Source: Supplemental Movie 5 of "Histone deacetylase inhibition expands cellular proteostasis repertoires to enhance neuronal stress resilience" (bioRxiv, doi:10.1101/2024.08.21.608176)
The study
The authors use the C. elegans sensory neuron PVD, which has a large branched dendritic arbor, to test how neurons cope with defects in membrane trafficking or protein folding, and how the SIN-3/histone deacetylase complex affects this. RAB-10 marks one class of recycling endosome; they also film other Rab proteins.

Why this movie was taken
It is the wild-type reference for RAB-10, to set beside movies of another recycling-endosome marker, RAB-11.1, in wild-type and mutant neurons. One panel, one channel, shown in grey: GFP fused to RAB-10 at its own gene and switched on in PVD. The worm is a live L4 hermaphrodite anaesthetised with levamisole. By the methods, the view covers the PVD cell body and proximal primary dendrite in a single focal plane (spinning disk, 100x), anterior left and dorsal up. Images were taken every 200 ms; 500 frames would be about 100 s if none were dropped. No clock is printed. Scale bar 5 µm.

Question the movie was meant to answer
Where is the RAB-10 signal in the PVD neuron, and how does it behave over time?

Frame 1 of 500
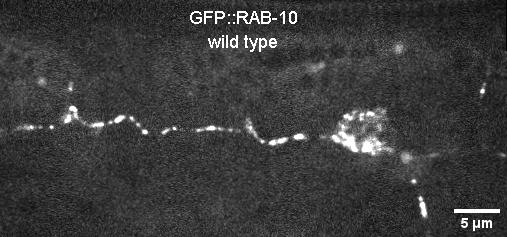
PVD is a mechanosensory and cold-sensing neuron whose primary dendrites run anteriorly and posteriorly under the skin and carry repeated, menorah-like branches, while a single axon descends to the ventral nerve cord. RAB-10 is a small GTPase: in its GTP-bound form it sits on membranes and recruits effectors, and after GTP hydrolysis it can be extracted into the cytosol. In other work, PVD needs RAB-10 and the exocyst to deliver branching receptors such as DMA-1 to the dendrite, with dynein and kinesin moving the carriers along microtubules.

At this moment RAB-10 is mostly on membranes. In the cell body, bright, partly merged compartments crowd the ventral and anterior cytoplasm and ring a dim centre, probably the nucleus; they are likely recycling endosomes, perhaps with some Golgi-associated membrane. The anterior dendrite holds a row of separate puncta and short elongated stretches, some at bends that may be the bases of secondary branches. More puncta line a process descending ventrally behind the cell body, probably the axon, whereas the presumed posterior dendrite is faint, perhaps because it lies partly out of focus.

One frame cannot separate moving carriers from parked ones. The series will test which compartments travel, in which direction, and whether the cell body exchanges material with the dendrite.

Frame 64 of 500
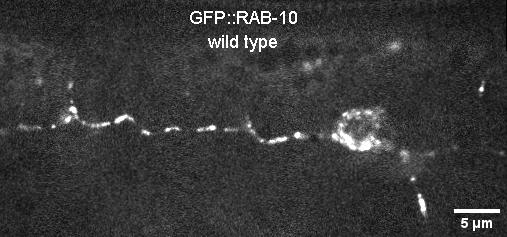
Over roughly 13 s, PVD keeps most of its dendritic RAB-10 compartments nearly in place, while a few small carriers already move between them. The same clusters persist along the anterior dendrite, at the presumed branch bases and in the probable axon, so these membranes look mostly parked, perhaps tethered at bends and branch points. On the slope just posterior to the dorsally branching bend, the inner of two puncta moves about 1.2 µm outward in 2–3 s, blends with its neighbour and briefly reaches the compartment at the bend. Dynein would fit, because this dendrite's microtubules are mostly minus-end-out in other work (PMC7159925).

A side branch also exchanges membrane with the primary dendrite. In the dorsal branch at the outermost bend, a small punctum leaves the larger parked one about 11 s in and moves ventrally, covering about 1.3 µm in the last 1.6 s and nearing the branch base.

In the cell body, RAB-10 compartments rearrange without dispersing. The gap between the two ventral clusters narrows and the dim centre becomes rounder, supporting its identity as the nucleus, though a changing focal plane may contribute. No carrier is followed from cell body to dendrite.

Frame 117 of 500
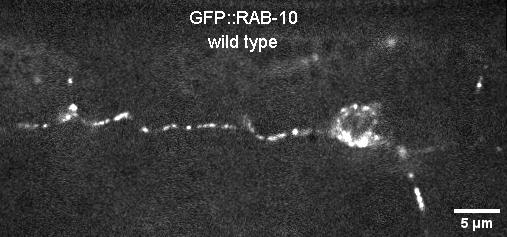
PVD now drives a RAB-10 carrier along the dendrite between two parked sites. Midway between the two bends, an elongated compartment holds together until about 3 s before the end, when a bright punctum separates from it and runs about 2.2 µm away from the cell body in 2.0 s, at 1.1 µm/s. It stops alone in a formerly empty gap, and in the last second edges slightly back. The parent compartment is left thinner. This is probably fission followed by a motor-driven run; dynein would fit the outward direction.

It is not the only traffic. Fainter puncta cross the same stretch outward earlier, each covering about 1.5 µm in some 1.5 s, so small carriers pass between compartments that themselves stay still. The punctum descending the dorsal branch at the outermost bend reaches the branch base in the first second and is lost in it, a sign that branch membrane returns to the primary dendrite.

Most other dendritic and axonal compartments keep their places. In the cell body, puncta dorsal to the nucleus reshuffle and the bright one at the dendrite's entrance dims, but its exit into the dendrite is not seen; slight drift or focus change could contribute.

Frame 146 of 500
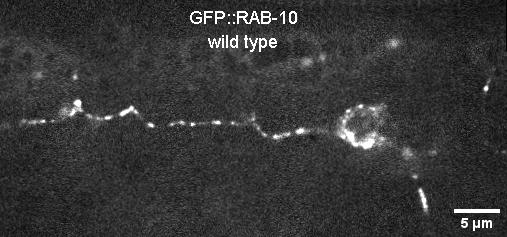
PVD's RAB-10 carriers alternate brief runs with pauses and can change direction. Beyond the outermost bend, a bead moves about 1.5 µm away from the cell body in the first 1.6 s or so and joins the end of a beaded stretch, which brightens and then fades back. This is probably another motor-driven hop ending in docking or fusion, although overlap would look the same.

The punctum that separated earlier between the two bends does not simply stop. It drifts about 0.5 µm back toward its parent during the first 2 s, then jumps about 0.9 µm outward within 1 s and stays put afterwards. Such reversals suggest that opposing motors act on one carrier. Its parent gathers into a compact spot, and the compartment in the dorsal branch holds its place.

Midway the whole outer dendrite dims, and in the last second the neuron shifts by about 0.6 µm and refocuses, so the sharper perinuclear ring and dimmer branch punctum are not reliable signs of trafficking. During this swing a very faint patch at the dendrite's entrance shifts outward by about 1.5 µm; it is too weak to count as export.

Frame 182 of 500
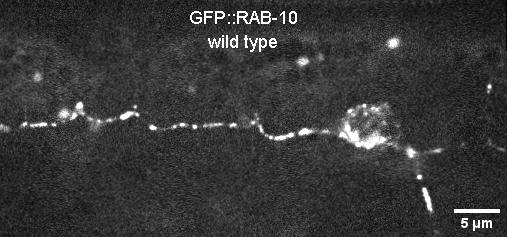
PVD's RAB-10 compartments mostly hold their positions over these 7 s, and the largest apparent change is optical. Late on, the dendrite and axon dim together while a dorsal-branch punctum sharpens; then they brighten as that punctum vanishes. Structures outside the neuron follow the same dimming and brightening, so the focal plane has moved through the worm, rather than RAB-10 leaving and rejoining membranes.

The new plane shows that RAB-10 also occupies the presumed posterior dendrite, supporting the earlier suspicion that it was out of focus. This process and the probable axon diverge at a bright compartment just behind the cell body. Puncta across the formerly dim nucleus probably lie in cytoplasm above or below it, and the new short stretch at the anterior dendrite's entrance cannot be counted as export.

One change precedes the focus swing: between the bends, the compact parent compartment extends or splits away from the cell body within about 2–3 s, while its earlier offshoot stays parked. It may be tubulating again, though a small focus change could contribute.

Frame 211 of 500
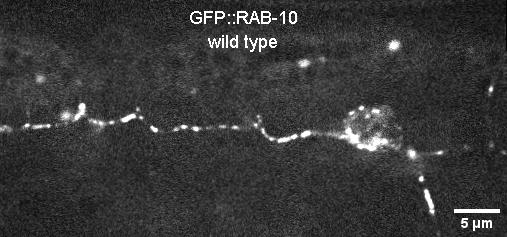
PVD moves RAB-10 membrane in both directions along the anterior dendrite during these 6 s, while most compartments stay parked. Between the two bends, the parent compartment sends its main mass outward: over about 5 s it creeps some 2.1 µm, at roughly 0.4 µm/s, until it meets the parked offshoot, and a small piece seems to continue just beyond. A fainter punctum overtakes part of the same stretch at about 1.2 µm/s. Different speeds on one stretch suggest carriers with different loads or motor numbers.

Farther out, small puncta run toward the cell body. One or two cross about 2 µm from beyond the outermost bend to its branch base within the first 3 s, and another then continues inward just past that base. With mostly minus-end-out microtubules here, kinesin is the likely motor.

At the dendrite's entrance, a punctum sits still for about 2 s, shifts nearly 1 µm toward the cell body and blends into smooth signal that may include cytosolic RAB-10. It could be return, but it is not seen to enter. The punctum just dorsal to the oval compartment at the branching bend moves out by about 0.3 µm and back.

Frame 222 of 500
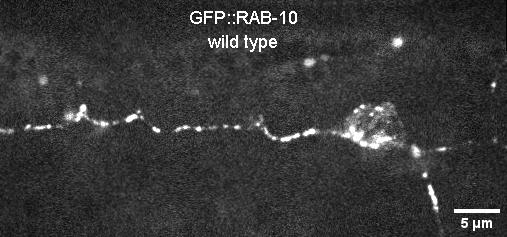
PVD appears to bring a small RAB-10 carrier back along its posterior dendrite during these 2 s or so. A faint punctum travels about 2 µm toward the cell body at roughly 1 µm/s and reaches the compact compartment where this process is best seen, then is lost in it. In other work the posterior dendrite's microtubules are mostly plus-end-out (PMC4669152), so dynein is the likely motor here. The punctum is dim, but it advances steadily against its parked neighbours.

The worm itself also moves. The cell body shifts about 0.6 µm posteriorly and dorsally, the anterior dendrite less, and structures outside the neuron follow, so this is residual body movement rather than transport. Within the moving neuron, the dorsal perinuclear puncta keep their spacing, and the beads between the anterior dendrite's bends keep their order with no clear new run.

The compartment where the axon and posterior dendrite diverge changes from nearly round to lobed. Local tubulation is possible, but a tilting focal plane could explain it. The anterior dendrite's entrance remains smooth to faintly grainy, with no carrier seen leaving the cell body.

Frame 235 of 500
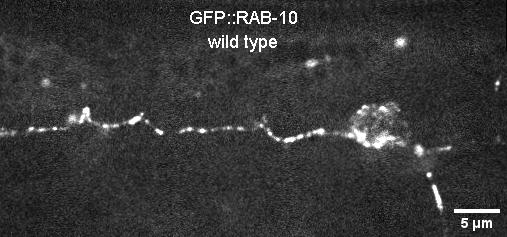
PVD's RAB-10 membranes now also move toward the cell body in the last stretch of anterior dendrite before it. Between the nearer bend and the cell body, the compartment at the proximal end holds still for about the first second, then advances roughly 0.6 µm inward over about 2 s. This exceeds the whole-neuron drift, because its gap to the bend widens while its gap to the cell body narrows. The stretch behind it becomes more beaded, so a piece probably split or was pulled from it. With mostly minus-end-out microtubules in this dendrite, a kinesin is the likely motor. This carrier has not reached the cell body.

In the posterior dendrite, the compact compartment that seemed to receive an inbound punctum lengthens into a thin line, probably tubulation after a merger, though the drifting focal plane could contribute. The axonal beads blend back into a smooth stretch, which favours focus over real remodelling there. One perinuclear punctum beneath the dorsal rim fades, possibly for the same reason.

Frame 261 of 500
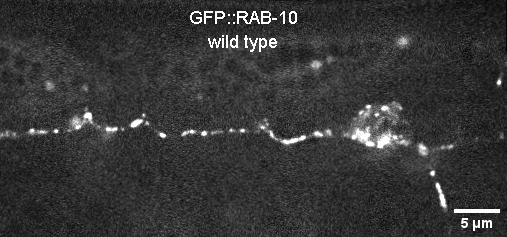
PVD sends a small RAB-10 carrier outward through the first part of the anterior dendrite. About 2.5 s in, a punctum emerges from the faint signal some 1.5 µm in front of the cell body, moves about 1.3 µm away from it in 2 s and joins the proximal end of the compartment that had recently advanced inward. Its track does not reach back to the cell body, so its origin is not shown, but the entrance is clearly a route for carriers.

Within about half a second of this arrival, the receiving compartment resolves into two spots about 1 µm apart. The incoming membrane may have joined and triggered fission, or the two bodies may only have overlapped. Nearer the bend, beads blend into a continuous stretch, with fusion, tubulation or drifting focus as alternatives.

Beyond the outermost bend, beads also run outward by several micrometres in the first 3 s, so outward traffic is active along the whole visible dendrite. In the cell body, the ventral streak of membrane breaks into a compact mass and separate puncta, suggesting local remodelling, while the offshoot between the bends and the axonal compartments stay parked.

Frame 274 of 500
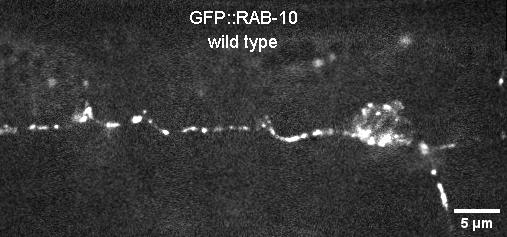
PVD now shows a fast inward carrier run that ends at a parked RAB-10 compartment. Far out on the anterior dendrite, a small punctum sits between a flat compartment just behind the outermost bend and the larger oval one nearer the cell body. Within the first second or so it leaves the flat one, crosses about 1 µm and disappears into the oval's outer edge. Because the gap changes between two persistent neighbours, drift cannot explain it. The speed, roughly 1 µm/s, suggests motor transport, probably by a kinesin, ending in docking or fusion; overlap would look alike. The oval then looks more compact.

At the outermost bend, a hazy patch gains a brighter edge that joins the branch-base compartment, which stretches dorsally. This could be tubulation into the branch, but the dendrite shifts dorsally here, so refocusing may contribute.

The pair formed by the recent split nearer the cell body blends again, so that fission may have been incomplete. No carrier crosses the dendrite's entrance.

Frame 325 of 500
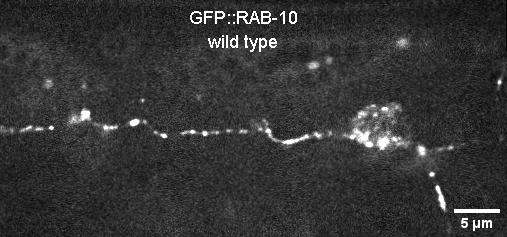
PVD now exports a RAB-10 carrier from the cell body's edge into the anterior dendrite. About 3 s in, just after a bead outside the cell body draws slightly back to its bright edge, a punctum leaves that edge, crosses the entrance and passes through the compartment nearest the cell body, covering about 4 µm in 3 s. It is hidden for about 2 s in the next bright stretch, then a bright body emerges on the same line at the same speed and climbs to the nearer bend. If it is one carrier, it has travelled about 9 µm in 7 s, at 1.2 µm/s, which fits dynein. Its source deeper in the cell body is not seen.

PVD also sends RAB-10 up a side branch. A punctum close to the oval compartment at the dorsally branching bend leaves it after 5–6 s and steps dorsally by about 1.4 µm in 5 s, while the oval stays. At 0.3 µm/s this suggests active transport; in other work only a few growing microtubules enter PVD's secondary branches, running both ways (PMC9524629). In the outermost dorsal branch, another small punctum pokes out about 0.5 µm from the base and then withdraws.

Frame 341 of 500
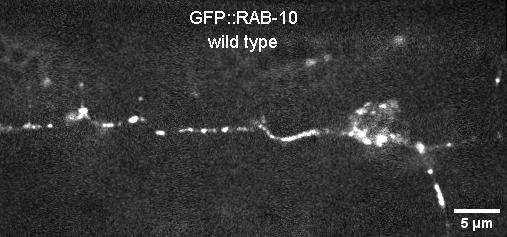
PVD carries the RAB-10 membrane exported from the cell body's edge onward, past the nearer bend. During these 3 s the bright carrier leaves the branch base at that bend and runs about 5.7 µm outward, at nearly 1.8 µm/s. It brightens each parked bead as it meets it and leaves it behind much as before. The parked compartments therefore do not block the dendrite: a moving carrier can pass them on its microtubule track, probably driven by dynein. The bead that seems to brighten late between the bends is this carrier passing.

Between the nearer bend and the cell body, the bead at the inner end of the bright stretch is separate for about the first 2 s, then joins it, leaving a continuous compartment. This suggests that pieces split and rejoin their parent, although close apposition below the optical resolution would look the same.

The punctum that climbed the dorsal branch now holds its distance from the oval compartment, so its run has paused there. The main perinuclear and axonal compartments persist, and no second carrier crosses the dendrite's entrance in this interval.

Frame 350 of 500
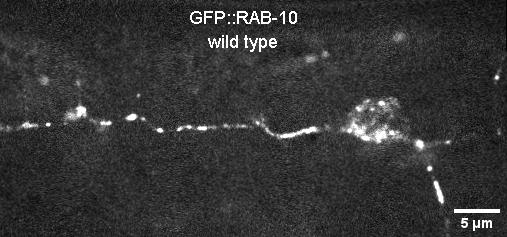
PVD delivers the exported RAB-10 carrier to the parked offshoot between the two bends. In just over 1 s it covers the remaining 2 µm or so, at about 1.7 µm/s, and blends with the offshoot, which then looks longer and brighter. The beads it passed are left in place, so drift cannot explain the run; dynein fits the direction, as before. This could be docking or brief fusion, but mere overlap would look the same.

At the same time another punctum approaches from the opposite side. From the lower end of the slope behind the dorsally branching bend, it runs about 1.7 µm toward the cell body in 1.4 s and reaches the stretch just beyond the offshoot. RAB-10 carriers thus move in both directions in the same few micrometres of dendrite at the same moment, as expected if dynein and kinesin both work there.

Nearer the cell body, the recently reunited compartment stays continuous. The faint punctum at the dendrite's entrance does not travel. The dorsal-branch carrier, perinuclear membranes and axonal compartments hold their places apart from slight whole-neuron drift.

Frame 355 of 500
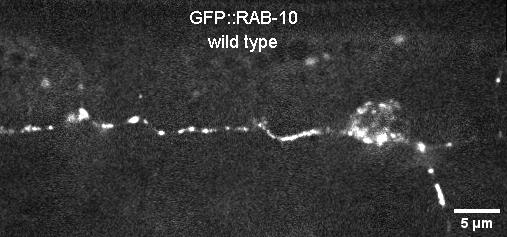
PVD moves the RAB-10 carrier out on the far side of the offshoot it had just met. Within about a second, the elongated compartment resolves into two: the offshoot keeps its place apart from a whole-neuron shift of about 0.3 µm, while a bead advances about 1 µm farther out and comes up against the next short stretch. Its line and speed, about 1 µm/s, nearly continue those of the incoming carrier. The simplest reading is that the carrier overlapped or briefly touched the offshoot and went on. A short fusion followed by fission, with a different piece leaving, is also possible, since RAB-10 alone cannot tell which membrane left.

The continuous compartment nearer the cell body stays intact, which supports a real merger there. The thin link to the posterior dendrite's punctum fades, but a slight focus change could do this. Perinuclear, dorsal-branch and axonal membranes stay parked, and the faint punctum at the anterior dendrite's entrance makes no outward run.

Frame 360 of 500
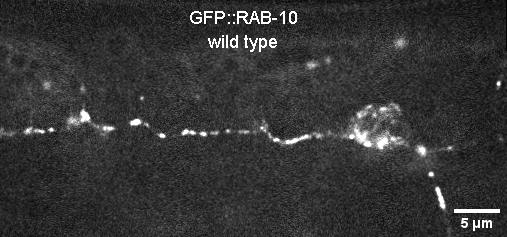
PVD brings the RAB-10 carrier to a stop at the next outward stretch between the bends. That stretch gathers into a compact, brighter bead and nothing continues beyond it within this second. If the track is one carrier, it has come about 19 µm from the cell body's edge in a little over 13 s, averaging 1.4 µm/s. It halts where the inward-moving punctum had also arrived, so this site may be a meeting point or a local depot.

Nearest the cell body, PVD begins to divide again the compartment I had taken as a more lasting merger. It stays continuous for about half a second; then its inner end dims, and a narrow break leaves a fainter piece toward the cell body. That merger therefore looks temporary, or the parts were only closely apposed. The piece has not travelled, and the faint punctum at the dendrite's entrance stays put.

The earlier offshoot stays parked. The whole neuron drifts ventrally by about 0.4 µm, so the softer perinuclear puncta and dimmer posterior-dendrite punctum may reflect focus.

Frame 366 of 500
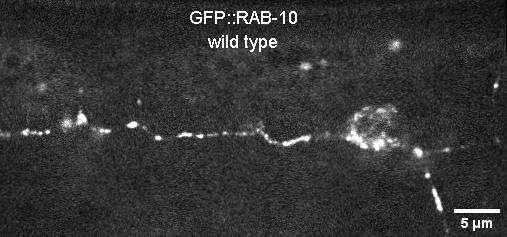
PVD starts another short outward run while the compartment nearest the cell body pulls back. At the foot of the nearer bend, a bead that has just left the bright stretch climbs about 1 µm outward over this second and slows near the branch base at the bend. Dynein would fit, and the bend is again where a carrier pauses.

Nearest the cell body, the faint inner fragment dims as the inner end of the parent stretch brightens, and that end stays bright and blunt. Retraction along a thin membrane link would fit, although loss of the fragment from focus is possible and a faint trace remains beyond the blunt end. Either way, it does not travel into the cell body.

The earlier offshoot, dorsal-branch carrier and axonal compartments keep their places within a whole-neuron drift of about 0.5 µm anteriorly. In the cell body, a ventral punctum blends into a short streak and the nuclear space clears, while the posterior dendrite becomes traceable farther out, so a tilting focal plane probably explains much of this. No carrier crosses the anterior dendrite's entrance.

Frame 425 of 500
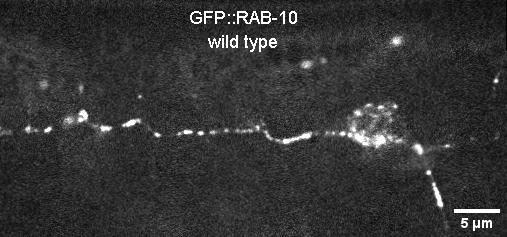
PVD exports RAB-10 membrane from the cell body's edge a second time, now in two steps. About 2.5 s in, a faint bulge on the bright anterior edge becomes, within 1 s, a separate bead about 0.8 µm out, while the bead beside it at the edge is unchanged, so focus alone does not explain it. The new bead parks for about 4 s; then a piece leaves its outer side, jumps about 1 µm farther in less than 1 s and joins a dim punctum, which stays brighter.

Traffic also runs inward. Between the bends, a punctum leaves the parked offshoot and travels about 4.7 µm toward the cell body in 8 s, passing parked beads and slowing to a stop near the nearer bend; kinesin would fit. Beyond the outermost bend, carriers go back and forth.

In the dorsal branch at that bend, a small punctum leaves the base, climbs about 1.4 µm in 8 s and joins the parked branch punctum, so RAB-10 membrane is delivered into a higher-order dendrite. The oval compartment at the dorsally branching bend shortens, then roughly doubles in length in the last 2–3 s, probably tubulation. Nearest the cell body, a faint bead stays separate from the bright stretch, so retraction was not complete. The axonal membranes remain parked.

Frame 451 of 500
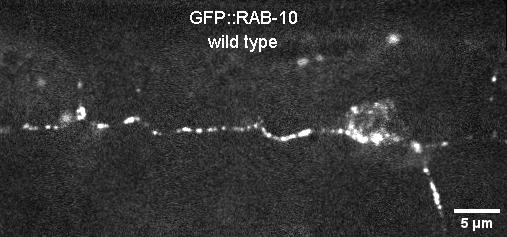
PVD runs several RAB-10 carriers at once during these 5 s. From the oval compartment at the dorsally branching bend, whose outer end has just drawn out into a tube, a punctum pinches off and runs about 4 µm outward in 4 s, past the flat compartment, to the branch base at the outermost bend. Another reaches that branch base from the other side, covering 3.5 µm inward in just over 2 s. Branch bases therefore receive carriers from both directions. Between the bends, a carrier leaves the spot where the long inward run had ended and goes about 3.5 µm back outward at 1 µm/s, so it may be the same carrier reversing.

In a presumed side branch of the posterior dendrite, a punctum moves about 1.5 µm from a parked one toward the branch base.

In the cell body, two puncta at the anterior-dorsal side of the nucleus draw together over roughly 2.5 s into one brighter spot that remains. This fits docking or fusion of endosomes, although overlap in depth would look the same and the more posterior dorsal puncta blur meanwhile. The bead at the anterior dendrite's entrance stays parked. The ventral end of the axonal stretch begins to separate as a bead.

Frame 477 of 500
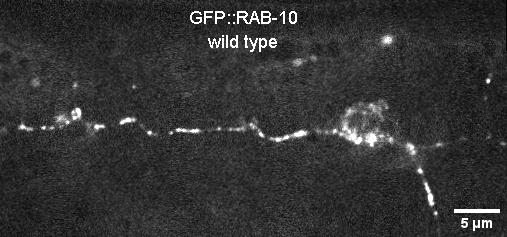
PVD continues long-range RAB-10 traffic in the outer dendrite while remodelling membranes closer in. A bead leaves the branch base at the outermost bend and runs about 2.5 µm outward in 2 s; another then takes up the outward movement farther along, at nearly 1 µm/s, so material may be handed on from stop to stop.

Between the bends, the carrier that had come back outward slows sharply. It creeps about 1 µm in 5 s, at 0.2 µm/s, and closes on the parked offshoot until the two form a nearly continuous stretch. This looks like capture at a stable site, by docking or fusion.

Where the axon and posterior dendrite diverge, the compact compartment elongates, then shows two lobes about 0.8 µm apart, one toward the axon, probably tubulation or incomplete fission. In the axon, a bead at the ventral end of the bright stretch edges farther from it.

In the cell body, the spot that had seemed to form by coalescence broadens and dims, which weakens my fusion reading, although the other dorsal membranes soften too and the neuron drifts about 0.6 µm anteriorly. The anterior entrance bead stays parked, with no new export.

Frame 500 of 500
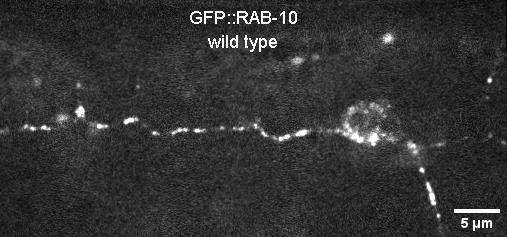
PVD ends the movie with most RAB-10 membranes parked and carriers still running among them. In the last 3 s a bead leaves the proximal side of the beaded stretch beyond the outermost bend and runs about 4 µm outward at 1.4 µm/s, past its parked neighbours. Between the bends, a punctum comes inward by about 1.3 µm in 2 s and joins the outer stretch, while the cluster at the offshoot separates and blends and finishes as two pieces.

At the branch base near the outermost bend, RAB-10 outlines a roughly 1 µm loop around a dim centre, probably the limiting membrane of a large endosome or a curled tubule; in the last second it looks filled, through collapse or a focus change. In the axon, the bead at the ventral end has now moved about 1.4 µm from its stretch since it began to separate, so axonal membrane is not entirely fixed. The entrance bead stays in place but dims late.

Overall, RAB-10 occupies perinuclear, dendritic and probable axonal membranes. Most pause, while carriers run in both directions, enter and leave side branches and, twice, leave the cell body's edge for the anterior dendrite. None was followed back into the cell body.

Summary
RAB-10 cycles between cytosol and membranes, where it recruits trafficking effectors. In PVD, other work shows that it helps deliver branching receptors to the dendrite (PMC4578882, PMC4669152). In this movie, RAB-10 compartments crowd the cell body around the presumed nucleus and occupy the anterior dendrite, presumed branch bases, side branches, posterior dendrite and probable axon from start to finish. Most stay parked for all 100 s, while carriers run between and past them in both directions. At 20–22 s a punctum split off and ran 2.2 µm outward. At about 58–71 s a carrier left the cell body's edge and, by the most likely reading, travelled about 19 µm out along the anterior dendrite at 1.4 µm/s, passing several parked compartments. A second bead left that edge at about 76 s, and a piece of it moved on at 80–81 s. Inward runs include one of 4.7 µm at 76–84 s. Speeds of about 0.2–1.8 µm/s suggest motors: dynein outward and kinesin inward in the anterior dendrite, where microtubules are mostly minus-end-out, and dynein inward in the mostly plus-end-out posterior dendrite. RAB-10 also entered and left side branches. Drift and changing focus limit subtler readings.

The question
RAB-10 is concentrated in perinuclear compartments and in discrete puncta and short stretches along the dendrites and probable axon, with the same overall pattern in frames 1, 211, 325, 360 and 500. It is mostly parked but clearly mobile: outward runs (frames 102–112, 289–356, 424–444, 485–500), inward runs (256–265, 343–350, 382–422) and local splitting and rejoining (235–261, 325–366). It reaches higher-order dendrites: one punctum climbed the dorsal branch from frame 300 to the end, another climbed the outermost branch at 386–424, and one came down it at 56–67. Export from the cell body's edge is seen at frames 289–297 and 376–404, but the source inside the cell body and any return into it are not shown. A single focal plane and one marker cannot establish fusion, cargo or motor identity, and one neuron cannot give transport rates.

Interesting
1. Carriers pass parked RAB-10 compartments and pause at bends and branch bases, which may be local depots for branch cargo. The passing is clear; the function is a guess. Co-imaging RAB-10 with DMA-1 and photobleaching single sites would test exchange.

2. Some carriers reverse: the offshoot moved out, back and out again at 20–26 s, and a carrier returned outward at 87–90 s from where an inward run had ended. Dynein and kinesin may both sit on one carrier. Confidence is moderate, because identity at the second turn is uncertain. Acute inhibition of each motor, and photoactivating a single bead, would test it.

3. One punctum can be followed in the dorsal branch for 40 s, moving in forward and backward steps from about 1 to 3.9 µm from the oval compartment. Few growing microtubules are seen in PVD secondary branches, and they run both ways (PMC9524629), so mixed microtubules or actin could explain the stepping. Whether it is the punctum seen there before frame 300 is uncertain. Fast volume tracking with microtubule and actin markers, in motor or myosin mutants, would test it.

